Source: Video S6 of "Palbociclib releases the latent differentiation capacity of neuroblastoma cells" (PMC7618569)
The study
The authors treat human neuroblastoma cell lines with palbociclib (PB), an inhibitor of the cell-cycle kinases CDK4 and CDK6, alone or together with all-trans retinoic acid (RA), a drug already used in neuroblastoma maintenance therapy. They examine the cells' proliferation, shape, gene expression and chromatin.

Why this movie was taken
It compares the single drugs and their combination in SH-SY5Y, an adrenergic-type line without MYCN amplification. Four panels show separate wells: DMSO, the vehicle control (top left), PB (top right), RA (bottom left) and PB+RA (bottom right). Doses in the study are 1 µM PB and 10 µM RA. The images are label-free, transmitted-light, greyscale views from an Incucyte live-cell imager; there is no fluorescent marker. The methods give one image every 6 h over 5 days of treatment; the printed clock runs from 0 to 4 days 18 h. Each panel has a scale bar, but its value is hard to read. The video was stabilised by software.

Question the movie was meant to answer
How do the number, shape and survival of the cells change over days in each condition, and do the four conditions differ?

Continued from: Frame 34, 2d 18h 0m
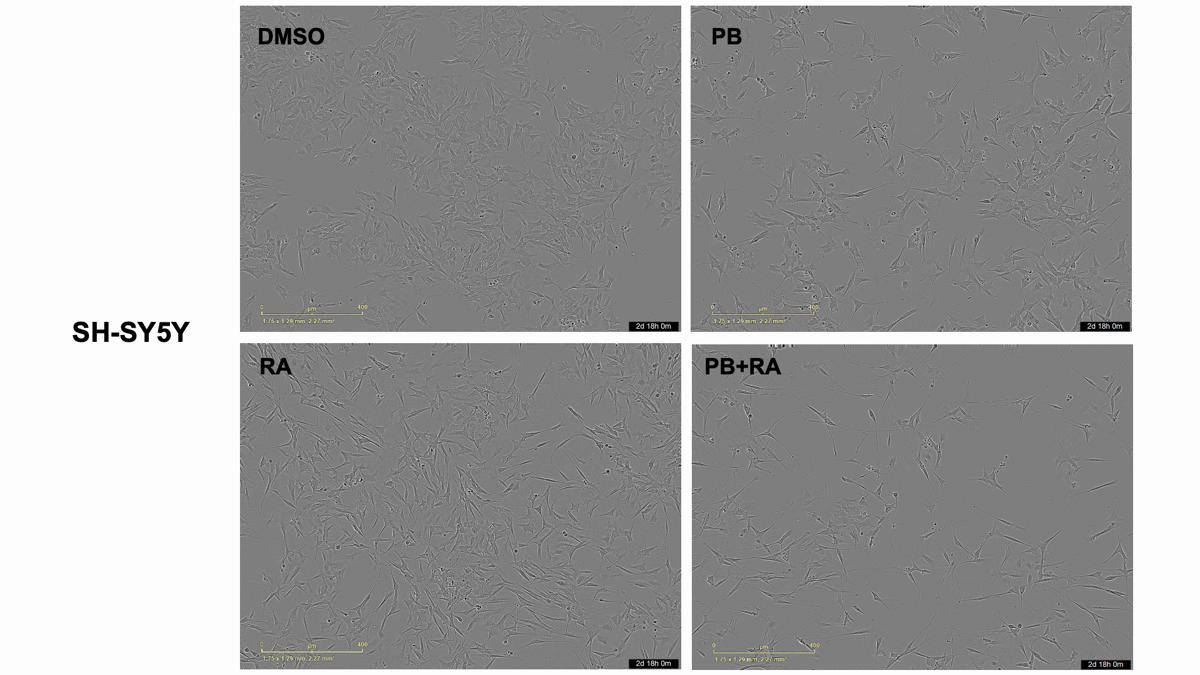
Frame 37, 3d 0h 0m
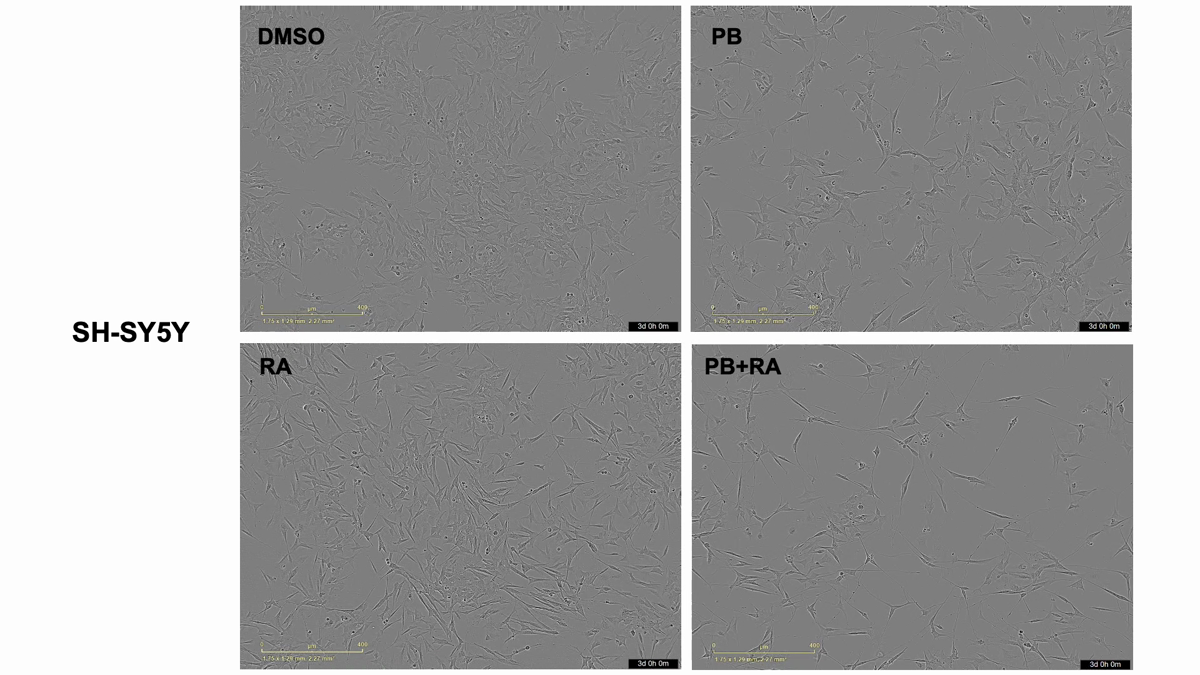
RA cells keep their polarised shape, so the difference from DMSO cells now looks more than momentary, and their cover barely rises in this interval while DMSO cells gain about 8%. In RA, narrow, distinct spindles still stream through the lower right, and the right-hand group, which held compact cells at 2d 18h, now carries long spindles reaching into bare space. DMSO cells are also crowded but mostly flatter and fainter, so crowding alone explains the RA shape less well; RAR-driven cytoskeletal remodelling is probably contributing. Multipolar RA cells persist, and a DMSO cell at the sheet's right margin has kept a long process over these six hours, so this is not clean neuronal differentiation.

Small groups of rounded cells stand out more across the DMSO sheet, and some remain in RA, compatible with continued division, though death is not excluded.

PB and PB+RA cells again redistribute without clear net gain, supporting sustained arrest. PB+RA cells near the top form a sparse chain linked by fine processes, and the single process in the upper right part has lengthened from about 200 to 300 µm. Because its far end lies in open space, growth explains it better than stretching between two cells. The granular clump near the top centre has not respread.

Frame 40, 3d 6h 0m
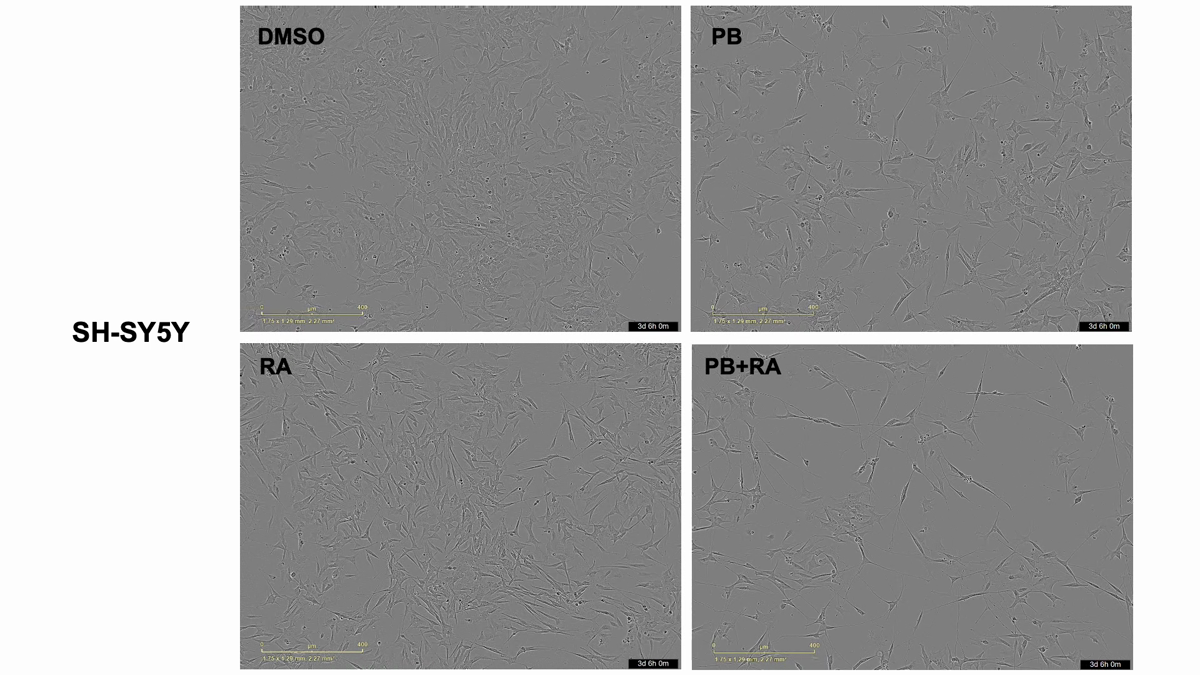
DMSO cells keep filling their remaining space and gain about a tenth in cover: spindles now enter part of the bare patch beneath the central sheet, and the sheet looks more even. RA cover hardly changes, so the control well, which had lagged behind, has drawn level. Continued cycling probably supplies the DMSO cells, while RA cells may now be slowing. Many central DMSO cells also lie side by side as narrow spindles, so crowding may explain more of the RA alignment than I allowed at 3d 0h.

RA cells still look more sharply outlined and remain streamed at lower right. On the right they have regrouped into strands joined end to end around bare patches. A group of dark and bright-edged bodies now sits in the lower right corner of this well, possibly dying cells.

PB cells gain slightly as they redistribute; compact bodies persist in the lower-edge clump.

PB+RA cells hold two shapes side by side. Left of centre a patch of flat, pale cells persists, while others near the top are very long, and the upper right process is still about 300 µm long. In other work SH-SY5Y cells under this combination also produced flattened cells beside neuronal ones over ten days (PMC12676116), so mixed fates are a plausible reading.

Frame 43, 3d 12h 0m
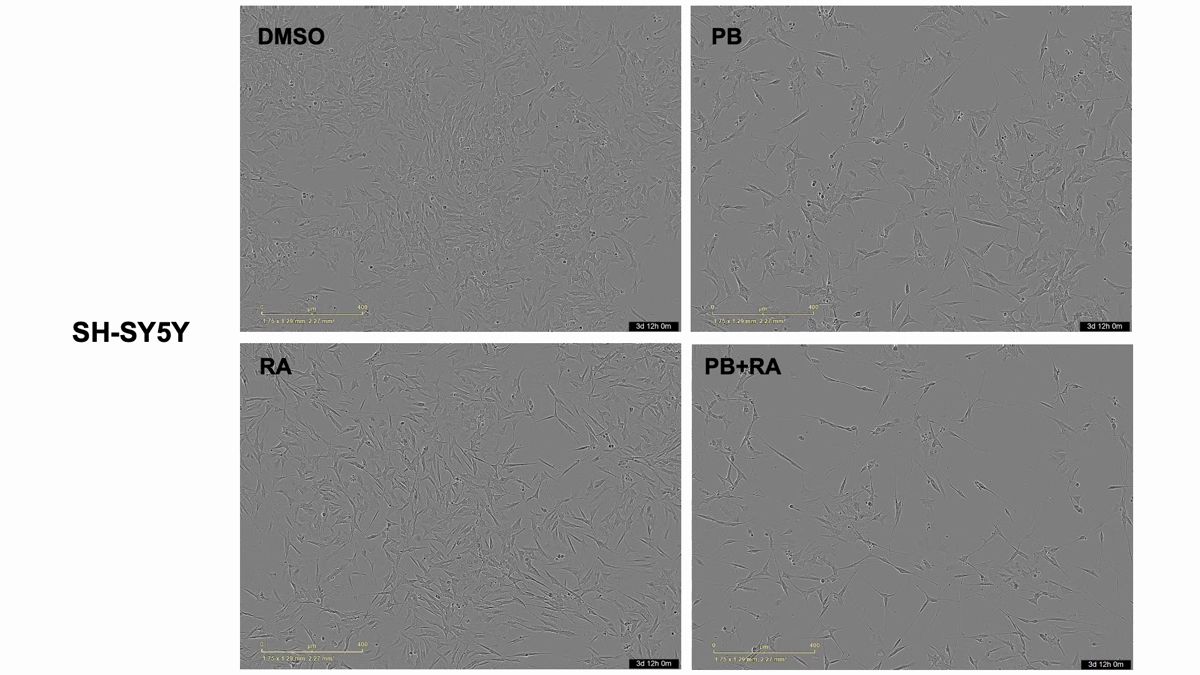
RA cells trade end-to-end contacts for more separate, polarised shapes. The strands that enclosed bare patches on the right have largely come apart into narrow spindles, many lying roughly parallel, beside one branched group. Because these cells stay slender after losing most of their contacts, crowding or stretching between neighbours explains their shape less well, and RAR-driven cytoskeletal change again looks probable. Multipolar cells persist, and close rounded pairs remain compatible with division under RA.

DMSO cells hold a dense, fairly even sheet and now cover slightly more than RA cells, with rounded cells prominent at its lower left; these could be mitotic or dying.

PB cells creep up only slightly in cover. Their lower-edge clump has dispersed, while several compact, dark bodies now sit left of centre, and some death is possible.

PB+RA cells remain sparse and process-bearing. Some long cells near the top have shifted or shortened, but fine links still cross the upper left, the flat patch left of centre remains, and the process in the upper right part holds at about 300 µm or more. Individual cells reshape, yet outgrowth in this well is maintained. The granular clump near the top centre is still in place, which fits dying cells better than mitosis.

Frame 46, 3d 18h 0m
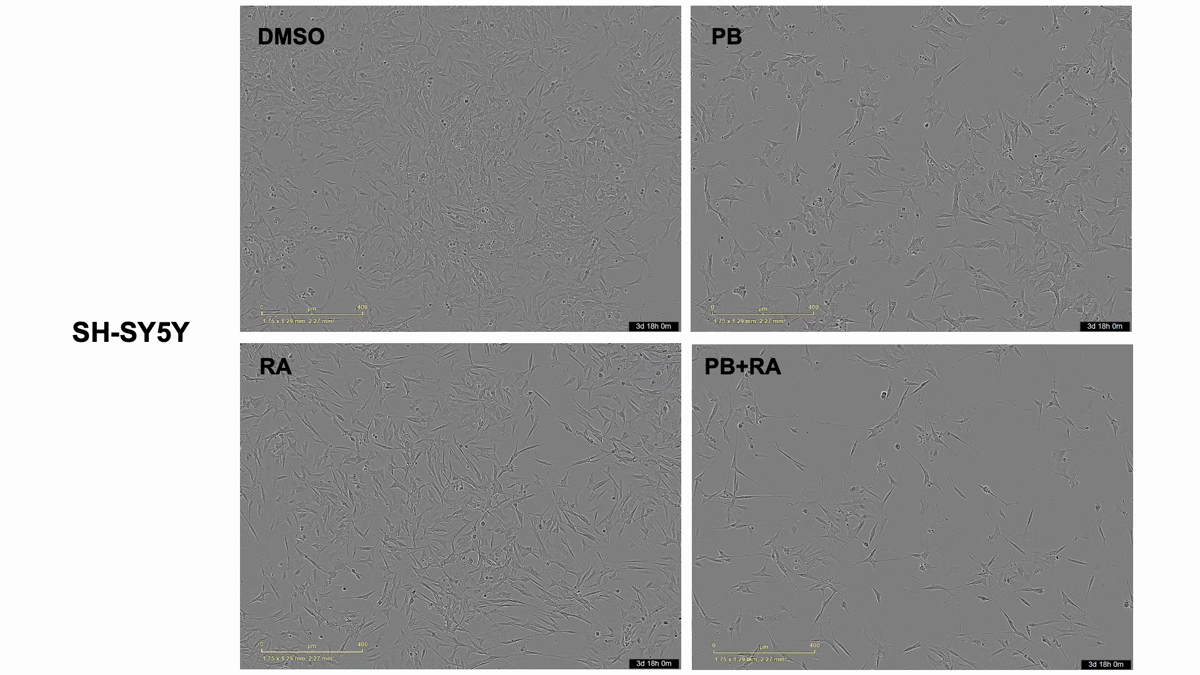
PB+RA cells keep their process-bearing shape as they move. At the left side of this sparse well, cells are joined by fine, straight processes, including a cross-shaped group whose thin arms span a few hundred micrometres, probably across more than one cell. In the upper right part, the long process followed since 2d 18h is still there, now beaded and branched at its far end. Some links may be drawn out by tension between separating cells, but one kept for about a day is better explained as neurite-like outgrowth under combined arrest and RAR signalling. Cell cover still shows no gain. The granular clump near the top centre persists, so scattered death is likely.

RA cells keep their spindle shape while exchanging partners: right of centre, several now converge into a branched group, and compact cells gather in the dense lower centre. The bright-edged cluster in the lower right corner also stays put.

PB cells redistribute, with cover again up a few per cent. The dark bodies left of centre have largely dispersed, while a compact knot appears at lower left. DMSO cells hold their dense sheet, with rounded cells scattered through it, compatible with continued cycling.

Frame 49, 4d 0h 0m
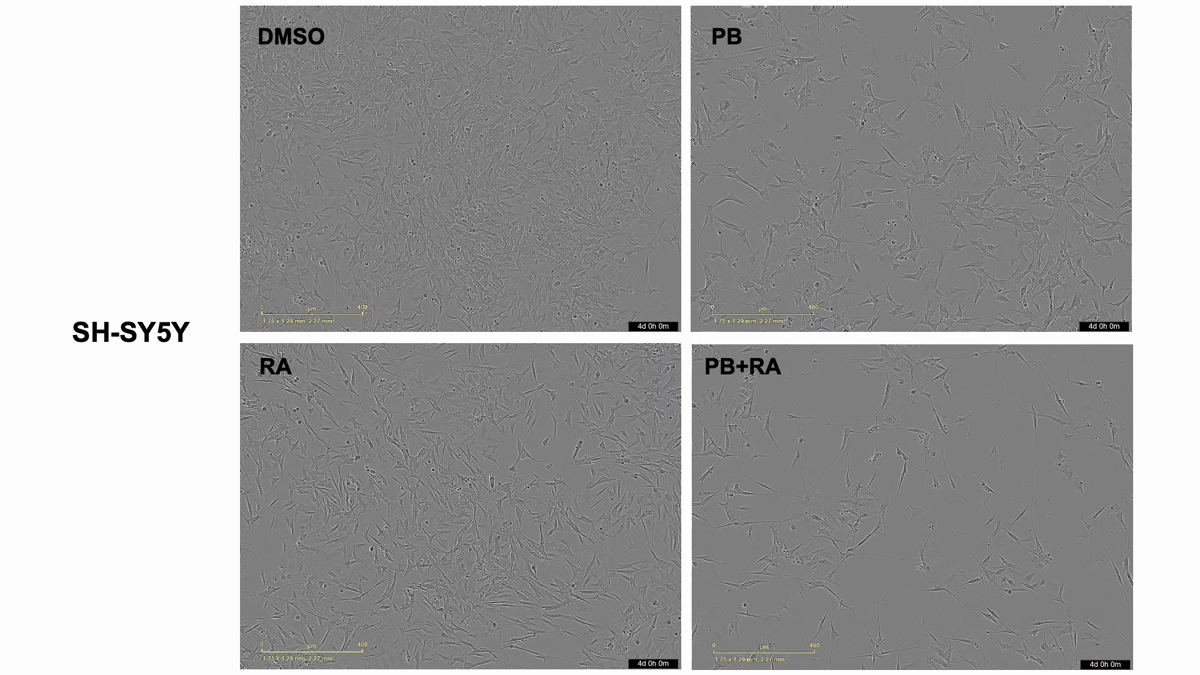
RA cells are spreading into their remaining open space as separate, polarised cells. The branched group right of centre has come apart, the strand along the right side has loosened, and spindles and a few three-armed cells now lie scattered across the former gap. Keeping a slender shape with fewer contacts again favours RAR-driven cytoskeletal change over crowding. A few short, thick, bright-edged bodies there could be cells rounding up together, dividing or detaching.

PB+RA cells have rearranged the cross-shaped group at the left and lost some of its fine arms, and a curved chain lies near the centre. Elsewhere outgrowth continues: a thin vertical process in the right half spans several hundred micrometres, and the one in the upper right part is still recognisable. Contacts here turn over while long processes as a class persist, so tension between separating cells is not a sufficient explanation. The well remains sparse, without obvious mass loss, although its granular clump near the top centre has not recovered.

PB cells gain little in this step, and their lower-left knot has dispersed, so it did not mark progressive local death. DMSO cells form an even fuller sheet, as continued cycling would produce.

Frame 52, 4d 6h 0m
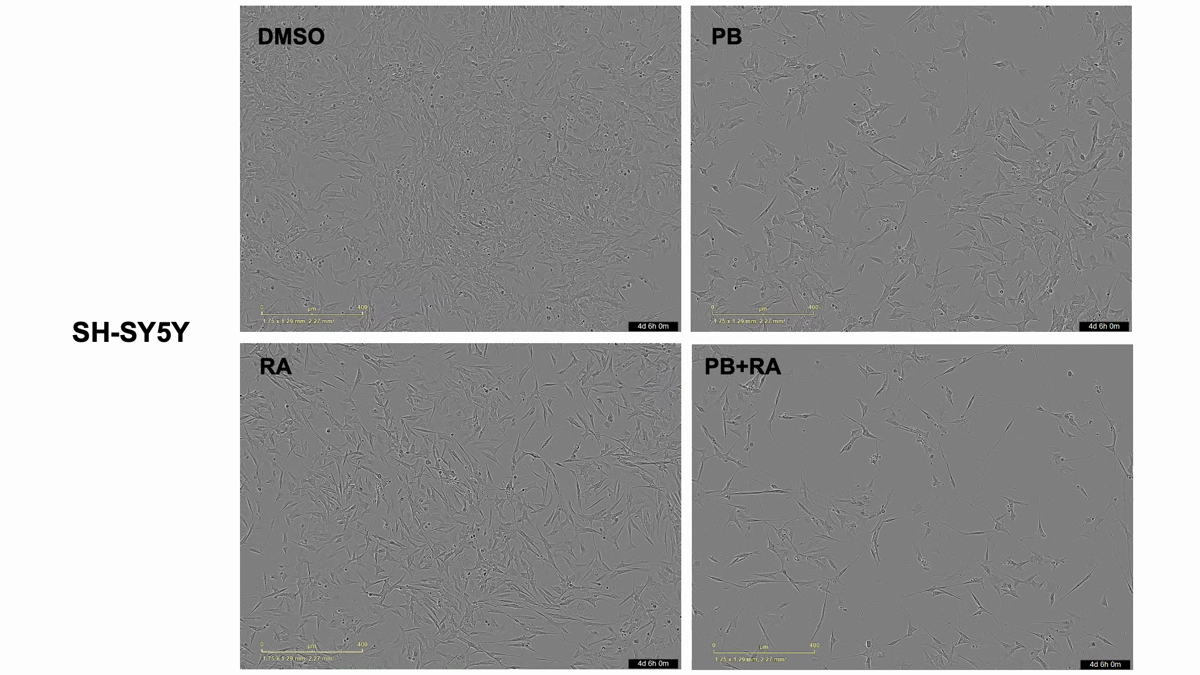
PB+RA cells have traded contacts again: the curved chain near the centre has broken up, and at the left side slender cells now line up as a straight strand spanning roughly 300 µm, probably more than one cell. At the same time the long, fine process in the upper right part remains, about a day and a half after it was first seen. Motile cells pulling on temporary contacts and more lasting neurite-like outgrowth therefore probably coexist. The well stays sparse without gain, as sustained arrest predicts; its granular clump near the top centre persists.

RA cells spread further into the gap right of centre as spindles and three-armed cells, and a loose chain now reaches the right edge. One short, thick, bright-edged body there is still in place and has resolved into a row of rounded cells. Lasting at least six hours, it fits poorly spread or dying cells better than a brief mitosis.

PB cells edge up slightly in cover. Many are broad and several-cornered, unlike the narrower RA cells, so blocking the cycle alone does not impose the spindle shape.

DMSO cells stay densely packed, with rounded cells conspicuous at lower left and the right margin. Mitosis is likely for some, but crowding-related death or detachment is increasingly plausible.

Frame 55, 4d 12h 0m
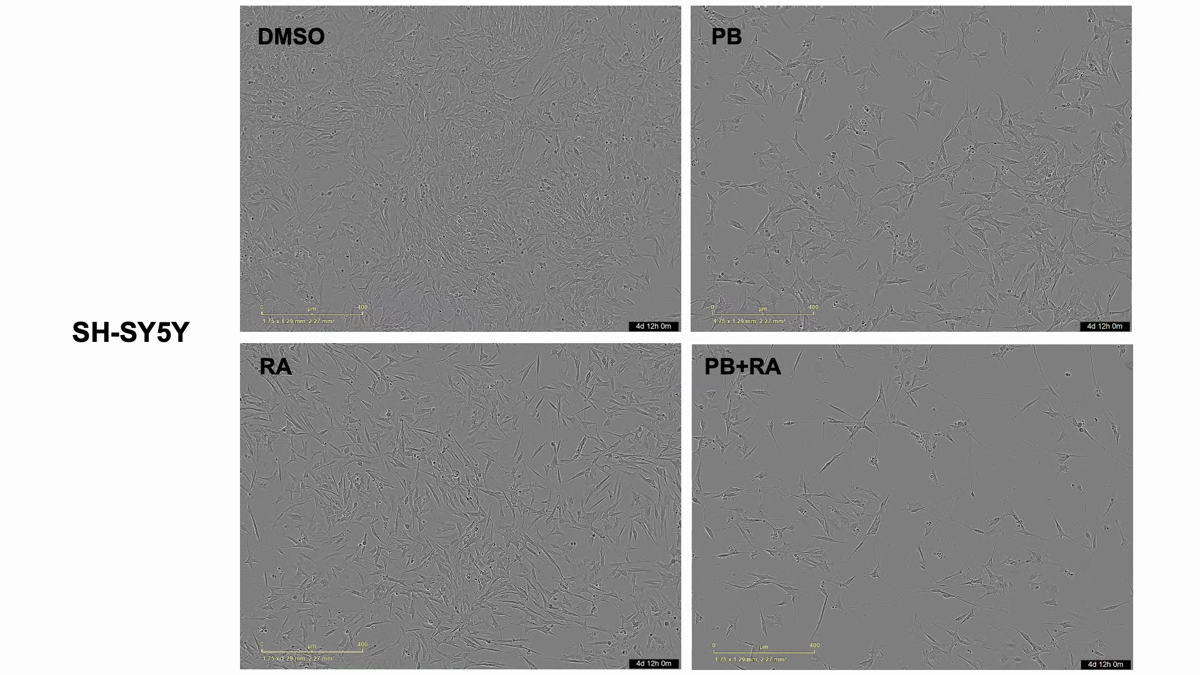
RA cells keep their polarised shape while changing partners: the arched chain right of centre has broken up into separate narrow spindles, some in parallel groups, and spindles in the dense lower centre now fan into curved streams. RAR-driven cytoskeletal change probably supports this shape and local crowding the alignment. Near the former chain, the bright-edged row of rounded cells is still almost where it was at 4d 0h; twelve hours is too long for a mitosis, so poorly spread or dying cells are likelier.

PB+RA cells have lost the straight strand at the left, while several near the top now meet in a star-shaped group. The process in the upper right part is still traceable at about 300 µm, so turnover of contacts and lasting processes again go together. Cover in this well stays flat, and the granular clumps near the top remain.

PB cells regroup right of centre, with cover again slightly higher; broad, spread cells may be enlarging as well as redistributing, which other cells do when palbociclib holds them in G1 (PMC10912267). DMSO cells remain densely packed, with their lower-left rounded cells less clustered, so no progressive local death is evident there.

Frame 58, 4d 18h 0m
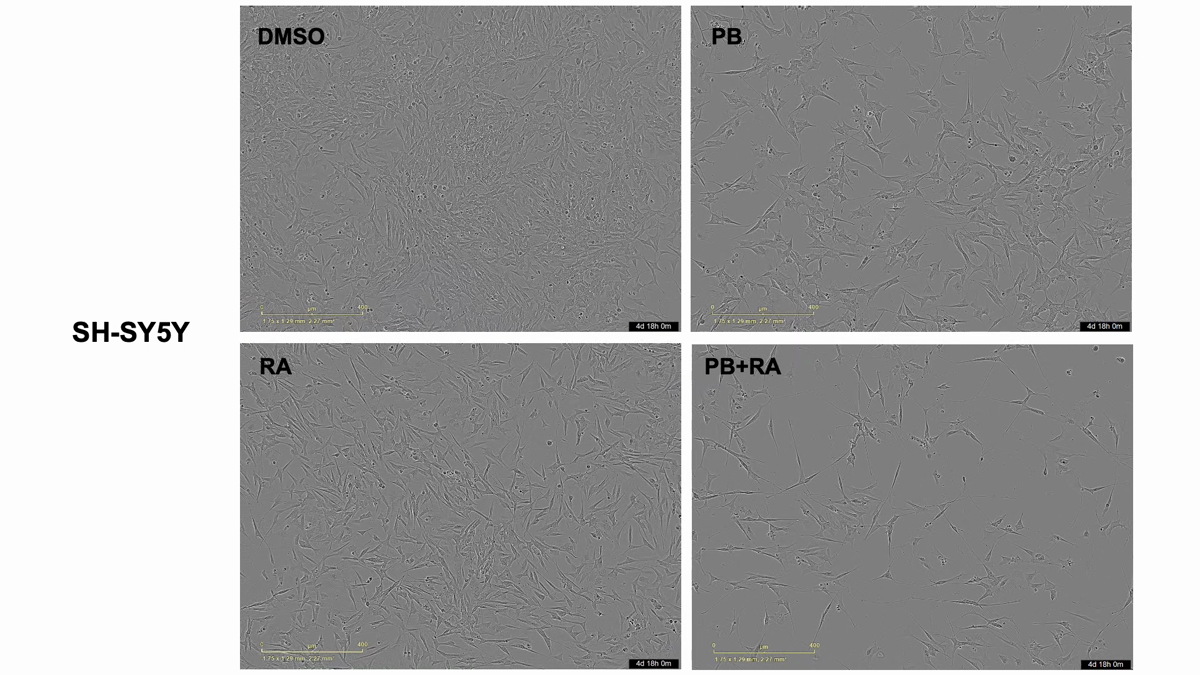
CDK4/6 inhibition remains the clearest divide between wells at the end. DMSO cells form a nearly continuous sheet with swirling, aligned spindles, covering about nine-tenths of the surface, and RA cells cover about three-quarters. PB cells cover just over half and PB+RA cells under a third. The two inhibited wells are not alike: since two days PB cells have slowly gained nearly half again in cover, whereas PB+RA cells have gained none. Sustained G1 arrest is the probable cause of the divide. Broad PB cells may simply have enlarged, or some may still divide; narrow PB+RA cells cover less per cell, so cover alone cannot prove fewer divisions under the combination.

Shape follows RA more closely. PB cells remain mostly broad and several-cornered, while RA and many PB+RA cells are slender. In PB+RA, the star-shaped group near the top has regrouped into a clustered knot with radiating processes, and long spindles with fine processes lie at the left, beside patches of flat cells. RAR signalling with arrest probably favours this neurite-like shape, although contacts keep shifting.

Granular clumps in PB+RA and RA, and a short, thick, bright-edged body right of centre in RA, persist. Scattered death is therefore likely, without mass loss.

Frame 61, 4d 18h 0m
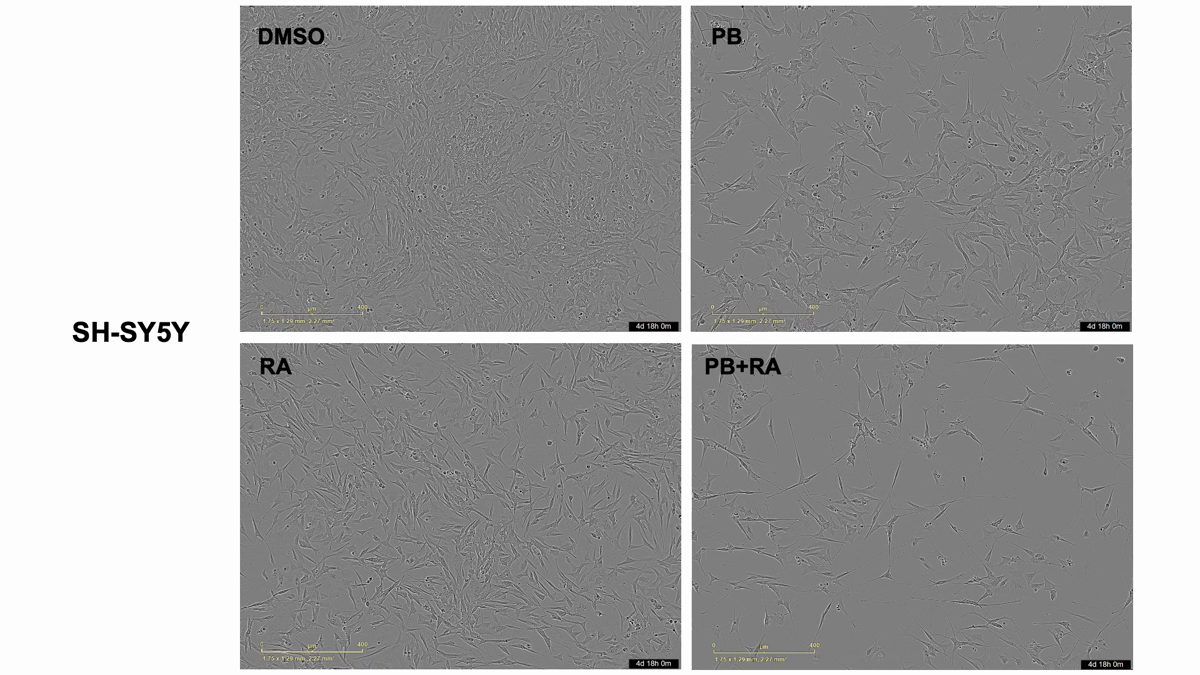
The cells have not advanced: the clock still reads 4d 18h and every cell in all four wells keeps its place and shape, so this is the same time point held on screen. The stillness says nothing about arrest or settling, since cells in every well were still moving in the preceding six-hour steps.

The repeated view allows two comparisons. In RA, the short, thick, bright-edged body right of centre lies close to a compact rounded cell; as a body of this kind has stayed in that area since 4d 0h, a persistent clump of poorly spread or dying cells is likely. In DMSO, cells are narrow and aligned within the sheet, but several at its open lower right margin are broad and many-armed. Crowding therefore probably shapes control cells strongly, while many RA and PB+RA cells stay slender with more space, as RAR-driven remodelling would predict.

